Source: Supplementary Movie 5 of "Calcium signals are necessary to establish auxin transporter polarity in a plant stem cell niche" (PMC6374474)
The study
The authors image the inflorescence shoot apical meristem (SAM) of Arabidopsis, using live reporters, chemical treatments and mechanical perturbation, to study calcium signals, the auxin transporter PIN1 and microtubules.

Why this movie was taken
It is part of the description of spontaneous calcium signals, with no deliberate mechanical stimulus. The SAM expresses R-GECO1, a reporter of cytoplasmic calcium (brighter when calcium rises), and is immersed during imaging in LaCl3, known as a plasma membrane calcium channel blocker. The text gives 0.5 mM; the movie's description file says 0.5 M, probably a misprint. Single panel, one 2D confocal view over time. Intensity is colour-coded, apparently from dark blue (low) through magenta to orange-yellow (high); no colour key is shown. The printed clock, apparently h:min:s, runs from 00:00:00 to 01:00:40, about 10 s per distinct frame. The scale bar has no printed value. Several rounded outlines are in view; no label says which is the SAM.

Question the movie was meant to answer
What does the spontaneous calcium reporter signal do over about an hour in LaCl3?

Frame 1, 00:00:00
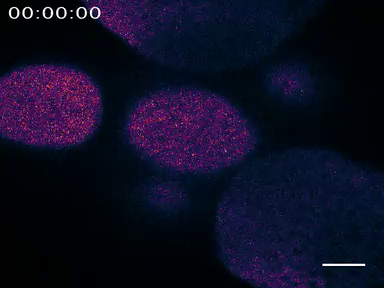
The shoot apex keeps a dome of dividing stem cells at its tip and produces flower primordia around its flank. The central oval is probably the meristem and the rounded bodies around it flowers at different stages, though nothing labels them; the two small faint patches may be the tips of organs just reaching the optical plane. Plant cells hold cytoplasmic calcium very low, with pumps and exchangers working against a much higher level in the wall and internal stores, so briefly opened channels can produce a sharp rise. R-GECO1 brightens when calcium binds its calmodulin domain. Lanthanum should block entry across the plasma membrane, so the experiment tests whether spontaneous signals need calcium from outside the cell or can be sustained by internal stores.

At this moment the tissue appears to be at rest: the central oval and its left neighbour show moderate, grainy reporter signal throughout, with no cell or patch clearly standing out, and the speckle is finer than cells, so it is probably detector noise. The two large organs are dimmer except along parts of their margins. Because R-GECO1 reports by intensity alone, that difference could reflect expression or focal depth as easily as calcium, and only changes over time can reveal signalling.

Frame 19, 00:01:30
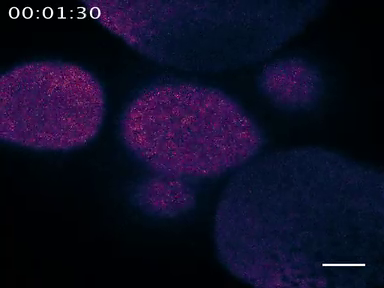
No cell or group of cells produces a clear calcium transient in these 90 seconds: nothing flares above its neighbours and decays, and no wave crosses the meristem. What changes is how the optical plane cuts the apex. The two small patches steadily widen and brighten, the lower one coming to meet the edge of the central dome, while the dome's own outline enlarges slightly. This supports the earlier guess that the patches are organ tips: as tissue rises through the focal plane, each rounded tip is cut lower and wider. Meristem growth is far too slow for this, so drift, or perhaps the shoot settling or swelling after immersion, is more likely.

The brightening tips are therefore poor evidence for rising calcium. The left organ dims modestly, and the dome's left flank stays slightly brighter than its interior; focal depth or bleaching could explain both. So brief a quiet spell cannot yet be credited to lanthanum.

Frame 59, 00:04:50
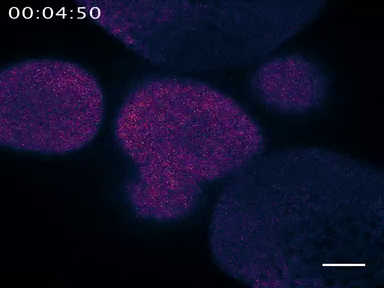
The lower body now proves to be joined to the central dome. By about 00:02:40 a bridge of reporter-bearing tissue links them, and it then broadens into a wide neck. It is therefore probably a young primordium on the meristem's flank. The optical plane has sunk below the shallow crease, or boundary, that separates their summits, so this is a deeper cut through existing tissue and not two organs fusing. The upper-right tip also widens but stays separate, as expected if its boundary lies deeper or it is an older organ.

Calcium still shows no clear transient or travelling wave. The dome's left flank stays brighter throughout, more like a steady difference in reporter level or depth than a signal that rises and is pumped away. The interiors of the dome and left organ dim relative to their margins, probably because more cell layers now lie above them. Lanthanum may be contributing to the quiet, but without untreated tissue this cannot be told.

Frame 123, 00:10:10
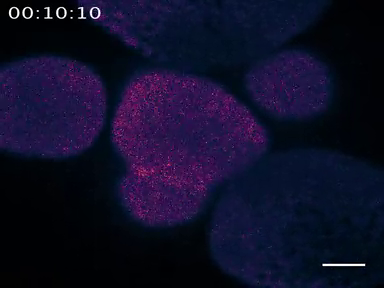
The cells in the crease between the dome and its young primordium now carry the strongest reporter signal. A small patch, perhaps one or a few cells wide, is already slightly brighter than its surroundings at the crease's left end by about 00:05:30 and distinct by 00:07:10. It reaches about a third above its surroundings by 00:08:20 and then holds, lying by 00:10:10 within a diffuse band along the crease. It builds over minutes, does not clearly fade and sends no wave into neighbouring cells, so it does not look like a brief calcium transient. A slow, local calcium rise remains possible.

Geometry could explain the band. The optical plane is still sinking, as the widening primordium and upper-right organ show, and the crease is a low saddle whose surface cells lie close beneath the light path. The dome's interior and left organ meanwhile dim, leaving brighter rims, as expected for deeper cuts. Higher reporter expression in boundary cells is another possibility. Spontaneous signalling therefore remains undetected, though drift weakens that negative result.

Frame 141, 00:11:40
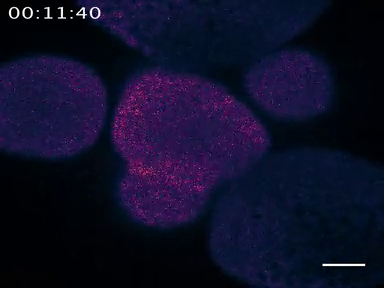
The boundary cells between the meristem and its young primordium hold their raised reporter signal without a clear rise or fall. The patch near the crease's left end persists, so it has now lasted about four minutes, and a weaker one near the right end, already faintly present, becomes a little more distinct. Neither spreads into neighbouring cells, and their flicker between frames is no larger than the detector noise. A spike that pumps and exchangers then clear would normally fade, so a steady difference in reporter level, optical depth or resting calcium fits better.

The positions favour geometry: a saddle slopes down at both ends, so as the optical plane sinks, cells there should lie closer to the surface than those in its middle. The dome's flanks likewise stay brighter than its slightly dimming interior. Outlines hardly change, so drift has slowed, making the absence of an obvious wave in this interval somewhat more trustworthy, though weak single-cell signals could still hide in the noise.

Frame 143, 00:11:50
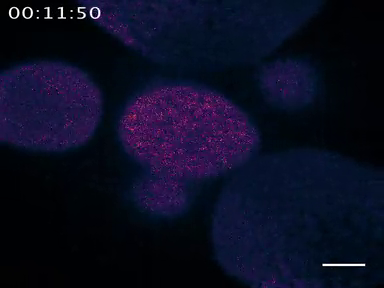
The apex is now being sampled nearer its summit, almost certainly because the microscope was refocused to undo the drift. In one 10-second step the meristem, its young primordium and the upper-right and left organs all have smaller cross-sections, and the neck joining primordium to meristem narrows. Growth or turgor loss would not shrink separate organs together this fast while leaving the two large flowers almost unchanged; steep little domes cut higher up would.

The meristem's core brightens by about a fifth at the same moment, returning to the level it had around 00:01:40, when the cut was equally shallow. Overlying cell layers therefore explain its earlier dimming, and neither bleaching nor a steady fall in calcium is needed there. The left organ behaves differently: its outline also returns to the 00:01:40 size, yet its signal stays about a third lower. Depth cannot account for that loss. Resting calcium may be falling in this organ, or its reporter may be bleaching faster.

The bright boundary patches are gone because those cells have probably left the plane, so this is not evidence that their calcium fell. The meristem's left flank keeps a few brighter spots, but no wave is visible.

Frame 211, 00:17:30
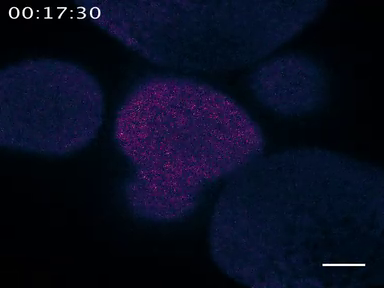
The meristem and its young primordium are again sampled progressively deeper, with no clear calcium transient or wave. Over nearly six minutes their joining neck broadens and the upper-right organ's cross-section widens, repeating the earlier drift. The neck's return confirms that the primordium's apparent separation was optical. As the plane sinks, the crease cells again become brighter than the dome's dimming centre, though less strikingly than before. This recurrence favours the saddle geometry over a one-off calcium rise, although stable expression or resting calcium differences there remain possible.

The bright spots on the meristem's left flank weaken by about 00:13:40, and a smaller one near 00:15:40 does not persist. None spreads, so noise or drift explains them as well as calcium does. The meristem is now about 12% dimmer than at 00:04:50, when the cut was similarly deep, so it too is losing signal that depth does not explain. The left organ loses about a quarter in this interval alone, and the upper-right organ dims even while widening. Bleaching or a slow fall in resting calcium must contribute, and either must act faster in these organs than in the meristem.

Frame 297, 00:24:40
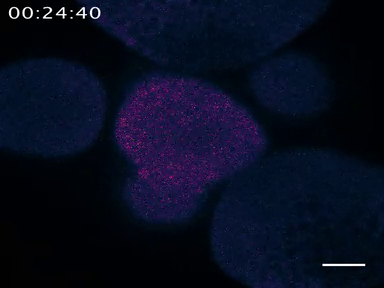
The meristem passes another seven minutes with no clear calcium spike or travelling wave. Its slow deepening is interrupted around 00:19:40, when the meristem, primordium and upper-right organ are all cut slightly smaller over about 20 seconds, probably a small refocus. The cut then deepens again, and the cells at the left end of the crease stand out as a small patch that sharpens from about 00:22:20 to 00:24:40 and does not spread. It lies where the patch lay before the first refocus and has nearly the same contrast, about 30% above its surroundings. That ties it to depth: either surface cells in the saddle or a few cells with stably high reporter or resting calcium. Coincidentally repeated calcium rises are unlikely.

The left organ loses about another quarter of its signal and the upper-right organ about a fifth, while the meristem's flank and core each lose roughly a tenth. Depth is a weak explanation for the left organ, which did not recover when the plane was raised at 00:11:50. A faster fall in resting calcium there, or faster bleaching, fits better. The absence of waves fits channel block, but the fading itself does not show that lanthanum caused it.

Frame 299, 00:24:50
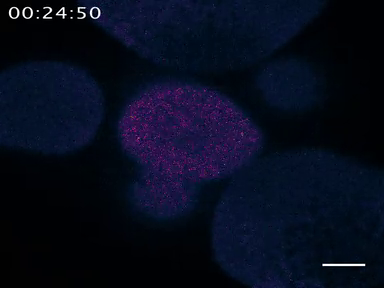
The apex is again being sampled nearer its summit, almost certainly through another refocus, larger than the one near 00:19:40. In one 10-second step the meristem, its young primordium and the upper-right organ all shrink in cross-section and their joining neck narrows, while the largest flowers barely change, as at 00:11:50. The patch at the crease's left end vanishes with the shift. Appearing in deeper cuts and disappearing in shallower ones, it behaves like a fixed feature of the saddle, although the calcium of those cells can no longer be followed.

The meristem's core becomes somewhat less dim, consistent with fewer cell layers above it. The left organ, by contrast, does not brighten although its outline shrinks too, confirming that greater depth is not what dimmed it. Bleaching, or a slow fall in resting calcium, remains plausible there. The upper-right organ also fails to brighten, though a blurred cut close to its tip would look faint anyway.

A few bright specks on the meristem's flanks are finer than cells and probably noise; no wave or cell-wide transient is visible.

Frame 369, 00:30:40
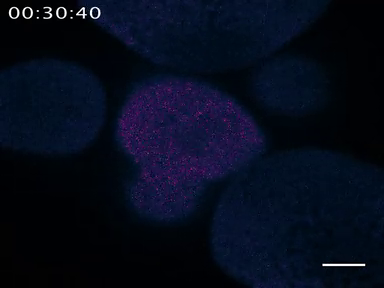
The meristem and its young primordium pass another six minutes without a clear calcium transient or wave, while the apex drifts again into deeper cuts. The primordium's cross-section and its neck to the meristem broaden gradually, the upper-right organ widens slightly, and the meristem's core dims more than its flank, all as expected if more cell layers again lie above the plane.

The meristem's left flank, which lost less in the previous drift, falls by about a tenth. Measured where the cut is as deep as at 00:17:30, core and flank are now both about 15–18% dimmer than they were then. Depth cannot explain that loss, so bleaching or a slow fall in resting calcium contributes; an intensity-only reporter cannot separate these.

A small bright cluster near the crease around 00:28:40 is gone a minute later and does not spread, so it is no stronger than noise. The earlier patch at the crease's left end only begins to lift above its surroundings, by about a tenth. The cut has reached only about the depth of 00:17:30, when the patch was equally faint, so this weak return is what a fixed feature of the saddle predicts.

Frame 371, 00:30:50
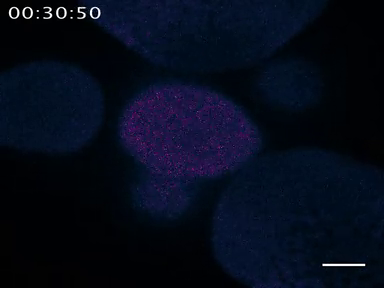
The apex is again being sampled nearer its summit, almost certainly through another refocus. In one 10-second step the meristem, its young primordium and the upper-right organ are all cut smaller and their joining neck narrows, while the largest flowers hardly change. The primordium becomes about a tenth fainter, as expected if the plane now cuts close to its rounded tip; a real calcium fall limited to it, timed exactly with the shift, is unlikely.

The meristem's core becomes slightly brighter, again pointing to overlying cell layers. Its left flank gains nothing from the shallower cut, nor do the left and upper-right organs. Compared with the equally shallow cut at 00:11:50, the meristem is now about a quarter dimmer and the left organ more than half dimmer, so a gradual loss independent of depth is clear. Bleaching or a slow fall in resting calcium could cause it, and the unequal rates show that tissues differ in one or the other.

The faint rise at the crease's left end disappears with the shift, once more following the depth of the cut, as a fixed feature of the saddle should. No wave or cell-wide transient is visible.

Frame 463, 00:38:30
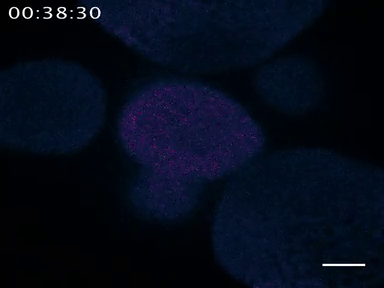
The meristem completes almost eight more minutes without a clear calcium spike or travelling wave, while its reporter signal sinks gradually across the dome. The core dims most, by about a seventh, and the flanks by about a tenth or less, leaving the left flank and the cells beside the crease relatively brighter. A slight deepening of the cut contributes, since the primordium and upper-right organ widen a little, but the neck and the dome's outline change only slightly.

Most of the loss therefore needs another cause. Bleaching probably contributes, but a slow fall in resting calcium as lanthanum limits entry would look the same. The tissues do not share it equally: the left organ, which has already lost most of its signal, now fades only slightly and is levelling off, and the large lower flower stops fading. They may be approaching a floor set by autofluorescence or by resting reporter signal.

The compact patch at the crease's left end does not return; a faint, diffuse band lies along the crease instead. The cut stays shallower than those that showed the patch, so its absence is expected and says nothing about calcium in those cells. Weak single-cell transients could still be hidden by noise.

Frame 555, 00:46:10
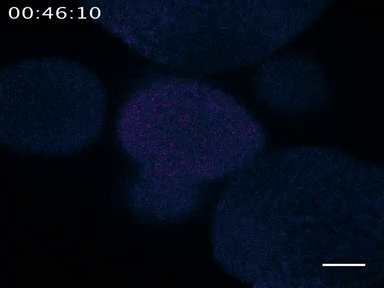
The meristem stays quiet for nearly eight more minutes: no cell clearly flares and recovers, and no wave crosses into the young primordium. A bright speck in the dome's interior at 00:43:40 is absent 10 seconds later and does not spread, so it is no stronger than noise.

The slower trend is a dimming that does not even out the dome. The core loses about an eighth of its signal and the left flank slightly less, so the flank and the cells beside the crease keep, and slightly increase, their advantage over the core. The primordium and upper-right organ widen a little, so a small deepening of the cut can explain the extra loss in the core, but not the loss in the flank. Bleaching is the simplest cause there, and a slow fall in resting calcium under lanthanum remains possible.

The fading is confined to part of the apex. The left organ, already faint, holds steady, and the large lower flower brightens by a few per cent. That slow rise involves the whole organ and sends out no front, so a small change in its depth, autofluorescence or resting calcium could each account for it. Weak single-cell signals are now harder to exclude.

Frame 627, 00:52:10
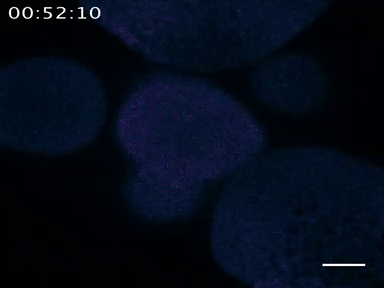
The meristem passes six more minutes with no cell clearly flaring and recovering and no wave reaching its young primordium. Its average signal keeps falling, by about a tenth in the core and slightly less in the flank. The fine speckle changes separately: it drops by 00:47:10, returns across all the organs at 00:49:10, then drops again. These returns come about every three minutes and affect grain finer than cells in separate organs at once, without a matching rise in average signal. They come from video compression and are not tissue-wide calcium pulses.

The spatial pattern is more informative. The core stays dimmer than a broad rim while the primordium and its neck broaden slightly, as expected if the plane is drifting deeper again. The crease band is diffuse, and its left end lifts slightly as the cut deepens, without forming a distinct patch. The left organ has stopped fading and the large lower flower brightens very slightly, so the loss is mainly the meristem's and its primordium's. Bleaching, or a slow fall in resting calcium under lanthanum, may underlie it. The quiet remains compatible with channel block, but weak single-cell transients could now go unseen.

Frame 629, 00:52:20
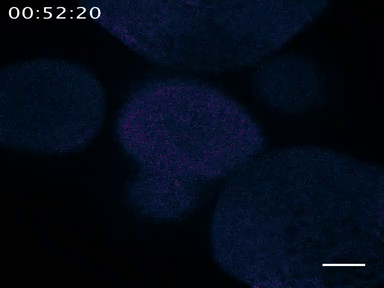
The apex is again being cut nearer its summit, very probably through another refocus. In one 10-second step the meristem's upper edge draws in, its young primordium and the upper-right organ are cut smaller, and the neck narrows, while the two largest flowers hardly change. Separate organs could not shrink together this quickly by growth, and water loss should not spare the large flowers.

The meristem looks grainier, but its average signal gives no sign of a calcium response. The core gains about 5%, as expected with fewer cell layers above it; the left flank does not change, and the crease loses signal as its cells leave the plane. The grain is finer than cells and returns in the large flowers at the same moment, as it has about every three minutes, so this is video compression coinciding with the shift.

Because the shallower cut does not restore the flank, the fading of the past hour there is a lasting loss. At a similarly shallow cut around 00:34:40 the meristem was about a quarter brighter. Bleaching or a slow fall in resting calcium remains the likely cause. No cell-wide transient or wave accompanies the shift.

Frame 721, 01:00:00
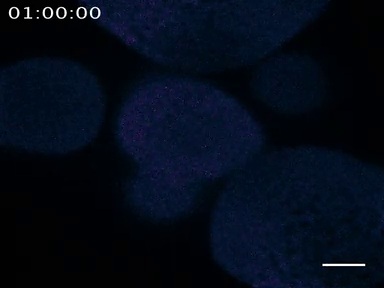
The meristem stays quiet to nearly the end of the hour, with no cell clearly flaring and recovering and no wave entering the young primordium. Faint clusters beside the crease around 00:56:10 are gone by 00:57:20 without spreading, so they are no stronger than noise. A small bright spot on the upper flower's margin sharpens by 00:58:40 and remains at 01:00:00, but that margin was already brighter and its average signal is steady, so it looks more like a local reporter or depth difference than a calcium spike.

The primordium and its neck broaden and the meristem's core dims relative to its left flank, as if the plane is deepening again. The large lower flower meanwhile continues a slow, even brightening and is now about a tenth above its lowest level, near 00:35:00. This is far slower than a spike and has no front.

Across the hour, the lack of large signals fits lanthanum blocking calcium entry that spontaneous signals require. An untreated meristem in the same study, expressing the same reporter, sends waves across its dome at intervals of about 20–27 minutes, each raising the signal two- to three-fold. At least two such waves would be expected here and none occurs. Brief or weak single-cell rises could still have been missed in this faint signal.

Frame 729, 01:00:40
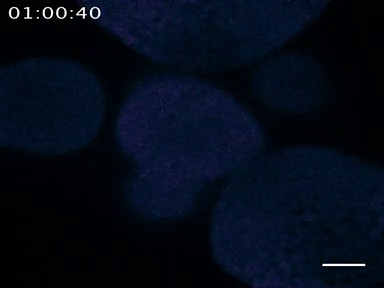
The meristem and its young primordium end the hour with no visible calcium signal: over these last 40 seconds no cell flares and decays, and no wave crosses the crease between them. The left flank and crease stay slightly brighter than the dim core, and the neck keeps its width, so the plane is nearly steady and the pattern still fits optical depth or stable reporter differences.

The spot on the upper flower's margin is still there at 01:00:20 but softer by 01:00:40. That makes the fixed difference I suggested less secure; a small, slow calcium change is possible, but noise and compression could produce the same softening.

The hour therefore shows no large or spreading spontaneous signal in lanthanum. Untreated meristems in the same study do signal, with waves that light the whole dome and brief flares of small cell groups between them. The contrast suggests that entry across the plasma membrane is needed, though not whether internal stores amplify it, nor whether the reporter here could still respond. A brief doubling in a patch about a cell wide should have stood out from the noise in the meristem; rises well below half could have been missed.

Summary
The shoot apical meristem renews stem cells in its dome and forms flower primordia on its flanks. Its cells keep cytoplasmic calcium low, so brief channel opening can produce a spike that R-GECO1 reports as brightening. Lanthanum should limit entry from the wall. From 00:00:00 to 01:00:40, the probable meristem and its neighbours show no clear calcium spike or travelling wave. The largest changes in shape come from optical depth: by 00:02:40 a deeper cut shows that a young primordium is joined to the meristem, and by 00:11:40 their neck is broad. Abrupt returns toward the summit at 00:11:50, 00:24:50, 00:30:50 and 00:52:20, and a smaller one near 00:19:40, each followed by renewed deepening, indicate repeated refocusing. Crease cells stand out from about 00:05:30 to 00:11:40 and 00:22:20 to 00:24:40, without spreading. Compared at equal depth, the meristem keeps its signal for the first ten to twelve minutes and then loses about half by the end; the left organ fades from the start. Bleaching and falling resting calcium may both contribute.

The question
In LaCl3 the spontaneous signal stays quiet and gradually weakens: no cell clearly flares and recovers, and no wave crosses the meristem. For large or spreading signals the answer is clear. Untreated, the same study's meristem sends a wave across its dome about every 20–27 minutes, raising the signal two- to three-fold (Supplementary Movie 1), whereas here the dome's average never departs from its slow trend by more than about 4%, and that only at a refocus. The equally shallow cuts at 00:11:50 and 00:30:50 show the meristem about a quarter dimmer at the second, so the weakening is not just depth. It cannot be credited to lanthanum: an untreated intact apex (Supplementary Movie 3) also starts bright and falls to about a third within some 13 minutes, before its later waves. Weak single-cell rises, well below a doubling, could be missed. The quiet fits a need for calcium entry across the plasma membrane, but one sample without proof that its reporter still responds cannot establish that.

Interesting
First, the left organ starts slightly brighter than the meristem and fades about four-fold by 00:38:30, then levels off. At 00:11:50 its outline and the meristem's both match those at 00:01:40, yet the meristem's signal is unchanged while the organ's is a third lower. Depth therefore cannot explain the loss. Resting calcium may be settling from a raised level after mounting or treatment, or the reporter may bleach faster there. Confidence is high for the difference, low for calcium as its cause. A ratiometric sensor and a final saturating calcium treatment would test this.

Second, the bright patch at the left end of the meristem–primordium crease follows the depth of the cut throughout the hour: its contrast rises each time the plane sinks and falls at each main refocus, at the same place. It is probably a fixed feature of the saddle (high confidence); whether through geometry, reporter expression or resting calcium is unknown. In other work the saddle-shaped boundary has distinct gene expression linked to its curvature (PMC4666715). Three-dimensional ratiometric imaging with a boundary marker would separate these.

Third, the tissue repeatedly rises through the optical plane, fastest at first. Stem elongation or swelling below the apex could contribute, but stage drift is equally plausible (low confidence). Fixed beads and z-stacks with and without LaCl3 would distinguish these.

